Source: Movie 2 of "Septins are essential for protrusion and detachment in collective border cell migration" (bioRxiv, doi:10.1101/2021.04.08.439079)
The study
Border cells are a group of four to six migratory cells that surround two non-motile polar cells. In the egg chamber, the cluster normally travels from the anterior end, between the nurse cells, to the oocyte. The authors knock down septins, a family of filament-forming GTPases, and study the cluster in fixed and live egg chambers.

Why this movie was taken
It is part of the live imaging of knockdown clusters, to be compared with a control movie. A stage 9 egg chamber was dissected and filmed in culture medium with insulin and low-melt agarose. The border cell cluster expresses RNAi against Sep1. There is one greyscale panel; the signal is probably LifeActGFP, which labels F-actin, but the marker and driver are not stated for this movie. Surrounding tissue is not labelled. There are 30 frames; the movie's frame interval is not stated (related stills in the paper are 12 min apart). The scale bar is unlabelled, probably 5 µm as in the related stills.

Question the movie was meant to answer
What do the shape, outline and position of a Sep1-knockdown border cell cluster do over time?

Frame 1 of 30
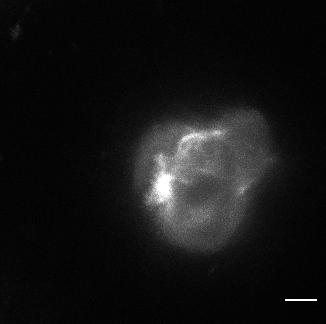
Border cells migrate as a single cohesive group: four to six motile cells carry two non-motile polar cells between the much larger nurse cells, here unlabelled, toward the oocyte. In normal clusters, guidance receptors raise Rac activity in a leading cell, which extends an actin-rich protrusion. E-cadherin holds the group together and grips the nurse cells, while myosin contracts the outer cortex and retracts protrusions. Septins assemble into membrane-associated filaments that in other cells stiffen the cortex and scaffold actin and myosin, so depleting Sep1 tests whether the cluster needs them to shape its surface and move.

At the start, the Sep1-knockdown cells are holding together as a compact group, probably a little over 20 µm across, with broad, rounded lobes bulging outward and shallow clefts where neighbours meet. No cell extends a long leading protrusion in this plane; at most one bears a small point on its outer edge. F-actin, if the signal is LifeAct, is concentrated in one intense patch toward one side and along a curved band that probably follows a cell–cell contact, while most of the outer cortex is only weakly enriched. The patch may be junctional actin near the polar cells, but one frame cannot establish this, nor the direction of travel.

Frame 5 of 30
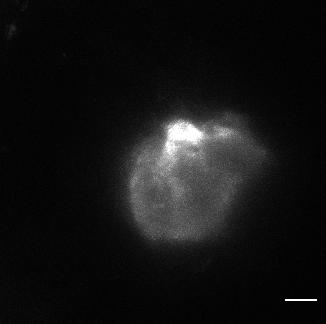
The Sep1-knockdown cells keep reshaping and redistributing their actin while the cluster moves little: the group shifts about 2 µm and stays together. Its lobes bulge and are reabsorbed from one time point to the next, with deep clefts giving way to a smoother oval and then to a broad, rounded body with a smaller shoulder. Rounded swelling of this kind could mean that cortical tension is poorly balanced between cells, but cells shifting around one another would look similar.

The intense actin concentration seen at one flank disperses, and strong actin builds up at the cluster edge near the cleft between lobes. This new patch is not steady: it flares, loosens into a weak mesh one frame later, and is dense again by the next. It may be new contractile or junctional actin, or the same structure carried round as the cluster turns; changing focus could also contribute. The small point on one outer cell is still faintly present but has not grown into a leading protrusion.

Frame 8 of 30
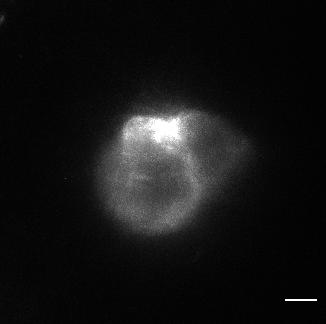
The Sep1-knockdown cluster continues to remodel its surface without extending a leading protrusion. One edge of the group keeps being the main site of actin assembly: the dense patch loosens into a curved cap, the cap briefly outlines a small rounded space about 2 µm wide beside a short spike, and a broad, intense patch then re-forms near the cleft between lobes. Folding ruffles or a bleb regaining its actin cortex could give this sequence, though focus changes could contribute. Because the actin stays on the same flank, whole-cluster rotation now looks less likely.

Below the patch, one cell or lobe has become strikingly round, with a continuous, moderate actin rim along its border with the dimmer neighbour. Rounding of this kind probably reflects cortical tension outweighing adhesion there. That neighbour keeps its blunt outer point. The group moves almost 4 µm, faster than before, but specks outside it move roughly 2–3 µm the same way, so most of this is probably sample drift, with a small movement of the cluster itself still possible.

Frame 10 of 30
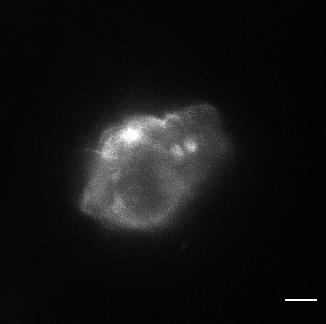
The Sep1-knockdown cells break up their single large actin concentration and assemble several smaller ones. The dense patch beside the cleft first loosens into a mesh, then gives way to a compact focus farther along the same flank, a weaker one at the outer edge, and two round foci 1–2 µm across inside the cluster, near the boundary between the lobes. The inner foci could be cell–cell contacts seen end-on or actin-coated membrane folds; the sharper outlines suggest that a focus change also helped reveal them.

The rounding of the lower cell was temporary: its side of the cluster becomes angular as a blunt corner pushes outward, while the opposite outer point draws in. A spike almost 3 µm long projects from the weak edge focus, probably a filopodium or a retraction fibre. The corner may mark local adhesion or protrusion against nurse cells. The group shifts about 2 µm toward it, but drift could explain this, and no large leading protrusion forms.

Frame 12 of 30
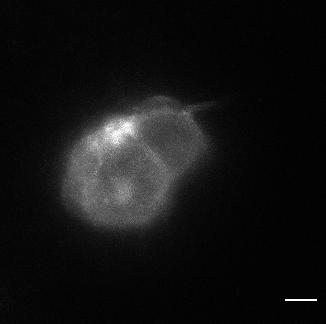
The Sep1-knockdown cells gather their scattered actin back into one dense patch beside the cleft, after briefly spreading it as thick bands along the flank of the larger cell or lobe. This return suggests that the site persistently favours actin assembly or contractility. The two inner foci vanish within one frame, so they were short-lived or lay in another focal plane. A softer focus persists within the larger lobe, probably cortical actin above or below this plane.

The blunt corner rounds up again, so it was not a stable foothold. A straight, moderately actin-lined contact now separates the two main lobes, showing that they still adhere. The smaller lobe first squares off with an actin-rich outer edge, then is capped by a smooth, faint dome about 7 µm wide, perhaps a bleb or another cell entering focus. Beside it is a thin spike about 6 µm long, a filopodium or retraction fibre. The group shifts roughly 3 µm away from this spike, which favours a retraction fibre, though drift remains possible.

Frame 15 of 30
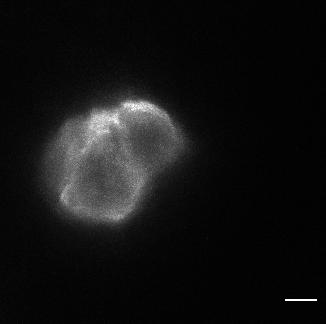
The Sep1-knockdown cells shift some of their strong cortical actin from the dense patch beside the cleft to other parts of the cluster's outer surface. The patch stays compact, then broadens and dims, while the smaller lobe's rounded edge gains a thick actin crescent. Twice this edge goes from smooth and actin-poor to actin-rich, and a faint streak lies inside it the second time. That favours blebbing, in which membrane swells off the cortex and actin reassembles beneath it, over another cell entering focus, although focus could still contribute.

The larger lobe changes from round to bell-shaped: actin first gathers at a blunt point on its free end, then marks two corners there. These may be local contractions or adhesions to nurse cells. Beside it, a dimmer cell or lobe becomes distinct along the outer flank.

The long spike is gone. The group moves about 3 µm farther away from its former site, at a steady pace and with no protrusion ahead, so drift remains as likely as migration.

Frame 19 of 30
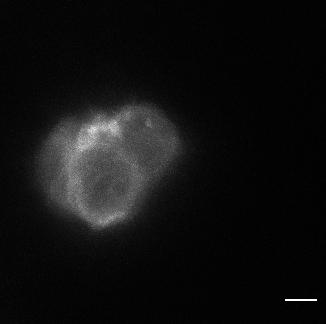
The larger lobe builds a short, broad protrusion at its free end, then loses it without moving the cluster. The lobe's two corners first round off as an intense actin focus appears on its border with the dimmer flank cell, perhaps a local contraction there. A faint bump then sharpens into a point and grows into an actin-containing knob about 4 µm long and nearly as wide. One frame later, only a blunt, actin-rich tip remains. Retraction after failing to gain a firm grip is plausible, as is a collapsing bleb; the knob could also have left the focal plane. Either way, this cell can still make protrusions, but this one was not sustained.

The border focus fades into a curved cortical band, while the patch beside the cleft persists throughout. The smaller lobe's thick actin crescent thins, and a ring about 1 µm across appears inside it, possibly an actin-coated vesicle or membrane fold. The group's earlier steady shift has nearly stopped, again arguing against sustained migration.

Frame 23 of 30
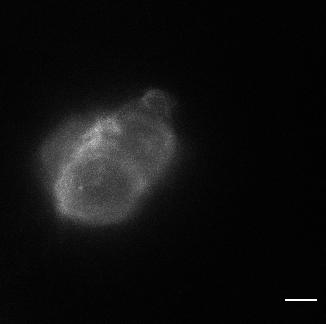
The smaller lobe pushes out what is probably a bleb. Actin first thickens along its outer edge near the cleft and becomes a dense cap, with a sharp step at the cleft, suggesting local contraction. The cap then shrinks to an intense focus lying inside a smooth, thin-rimmed edge, and one frame later the focus is gone and a rounded bulge about 5 µm wide stands out from this end. A thin, weak actin rim around a dim interior fits membrane driven outward by pressure better than an actin-filled leading protrusion. In other animal cells, losing septins makes the cortex markedly less rigid (PMC8099429), so Sep1 loss could contribute here; a small cell fragment entering focus is an alternative.

The larger lobe loses its actin-rich tip, briefly indents beside a small focus, then smooths again. The flank cell forms and loses a pointed corner. The persistent cleft patch remains, extending along the flank-cell border. The cluster stays cohesive and essentially in place, so this surface activity still does not produce net movement.

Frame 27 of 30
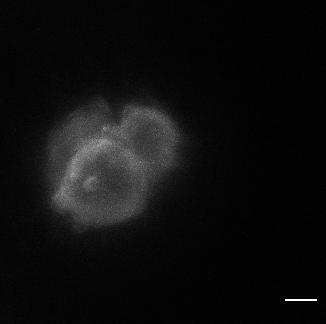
The smaller lobe reabsorbs its bulge and rounds up. The bulge first broadens into a low, thin-rimmed dome over an actin-rich base, then the lobe regains a thicker continuous actin rim. Bulging followed by cortical recovery supports a bleb over a separate fragment, although focus may contribute.

The long-lived cleft patch breaks up: it splits into two foci and then shrinks to a small dot, leaving a curved actin band along the larger lobe's border with the flank cell. After most of the patch has gone, the cleft between the smaller lobe and flank cell deepens from under 1 µm to about 2 µm. Loss of contractile or junctional actin there may let these cells round apart, but all three lobes remain in contact.

The larger lobe forms a pointed corner, which gives way to an actin-rich corner beside the flank cell and a faint bump. In the last two frames a focus appears inside it and grows to about 2 µm, perhaps a membrane fold or vesicle. No corner becomes a sustained leading protrusion, and the cluster stays essentially in place.

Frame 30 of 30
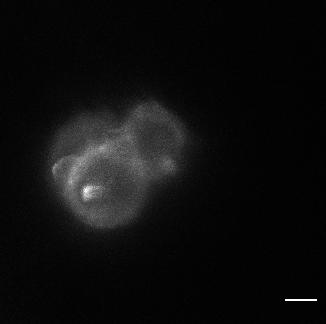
Two of the Sep1-knockdown lobes push out bulges where, or just beside where, actin has just concentrated. The smaller lobe draws its end into an actin-rich point, which one frame later is a dim knob about 3 µm wide and is then mostly reabsorbed. Along the larger lobe's border with the flank cell, an intense focus appears as the inner focus turns diffuse; in the next frame the border focus is gone and a thin-rimmed bulge about 3.5 µm wide protrudes about 3 µm farther out. Actin build-up followed by a dim, rounded bulge suggests local contraction driving blebs, though short-lived protrusions or focus changes remain possible. The inner focus also returns brighter, perhaps as a membrane fold.

The cleft deepens slightly, then partly fills again, and the lobes stay joined. The movie ends with the cluster cohesive, lobed and still reshaping, with no sustained leading protrusion or clear migration. A cortex weakened by Sep1 loss could explain the bulging, since septin-deficient cells are less rigid in other systems (PMC8099429), but nothing here reports tension or stiffness.

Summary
Border cells normally combine a Rac-driven leading protrusion, cadherin adhesion and myosin contraction of the outer cortex; septins probably help organise that cortex. Times are frame numbers because the interval is unknown. In frames 1–8, the Sep1-knockdown cells held together as rounded lobes while F-actin (if the signal is LifeAct) loosened and regathered, becoming a dense patch at a cleft between lobes. In frames 8–15, the patch dispersed and re-formed, and thin spikes came and went. The group's position in the field changed by about 14 µm between frames 1 and 15, then by only about 1 µm net to frame 30. Around frame 18 the larger lobe made a short knob and lost it. The smaller lobe bulged at frame 23 and recovered by 27, when the patch had largely gone. Further bulges formed by frame 30. The lobes stayed in contact throughout.

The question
The movie answers partly. The Sep1-knockdown cluster stays cohesive, compact and lobed: cells round up (frames 8, 30), form corners (frame 15) and push out short-lived, probably bleb-like bulges (frames 23, 30). No sustained leading protrusion appears. Position is less clear. During the early shift of over half a cluster width, specks outside the cluster moved the same way, most of them by about half or more of its travel while they stayed in view (to frames 9–12), so much of it was probably drift; some migration cannot be excluded without nurse cells or the oocyte as landmarks. From frame 15 the group is nearly stationary.

The study's control movie differs in direction rather than in restlessness. That cluster elongates to 1.4–1.9 times its width from frame 12 (the knockdown never exceeds about 1.4), repeatedly extends a broad protrusion on one side, and advances about 31 µm in 30 frames, if its bar is also 5 µm. Its lobes, clefts and bright actin at cell contacts look similar, and its outline changes about as much from frame to frame, so these are not specific to Sep1 loss. One cluster of each, with unknown intervals and no drift check for the control, makes the missing protrusion suggestive rather than proven.

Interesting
1. Actin concentrates just before several dim, thin-rimmed bulges appear (frames 22–23, 28–29 and 29–30). Local contraction may drive blebs. Low to moderate confidence: other build-ups, such as the border focus at frame 16, produced no bulge there, and focus changes could mimic the sequence. Fast z-stacks with membrane and myosin markers, with and without Rho-kinase inhibition, would test it.

2. Actin repeatedly rebuilds where lobes meet at the cleft (strongest at frame 8, still present at 23). It has mostly gone by frame 26, more than general dimming explains, and the cleft then deepens to about 2–2.5 µm (frames 27–28). The patch may hold a contractile junction together. Low confidence, since it happened once, the cleft partly fills by frame 30 without a comparable patch, and control cells also show bright contacts. E-cadherin and myosin imaging, plus laser ablation of the patch, would help.

3. A focus inside the larger lobe recurs: a speck at frame 23, nothing clear at 24–25, about 2 µm wide at 27, small at 28, diffuse at 29 and a conspicuous 2 µm body at 30. It could be a membrane fold, actin-coated vesicle or end-on contact, and need not be one structure. Low confidence about identity. Membrane and endosome markers in z-stacks, with polar cells labelled, would distinguish these.

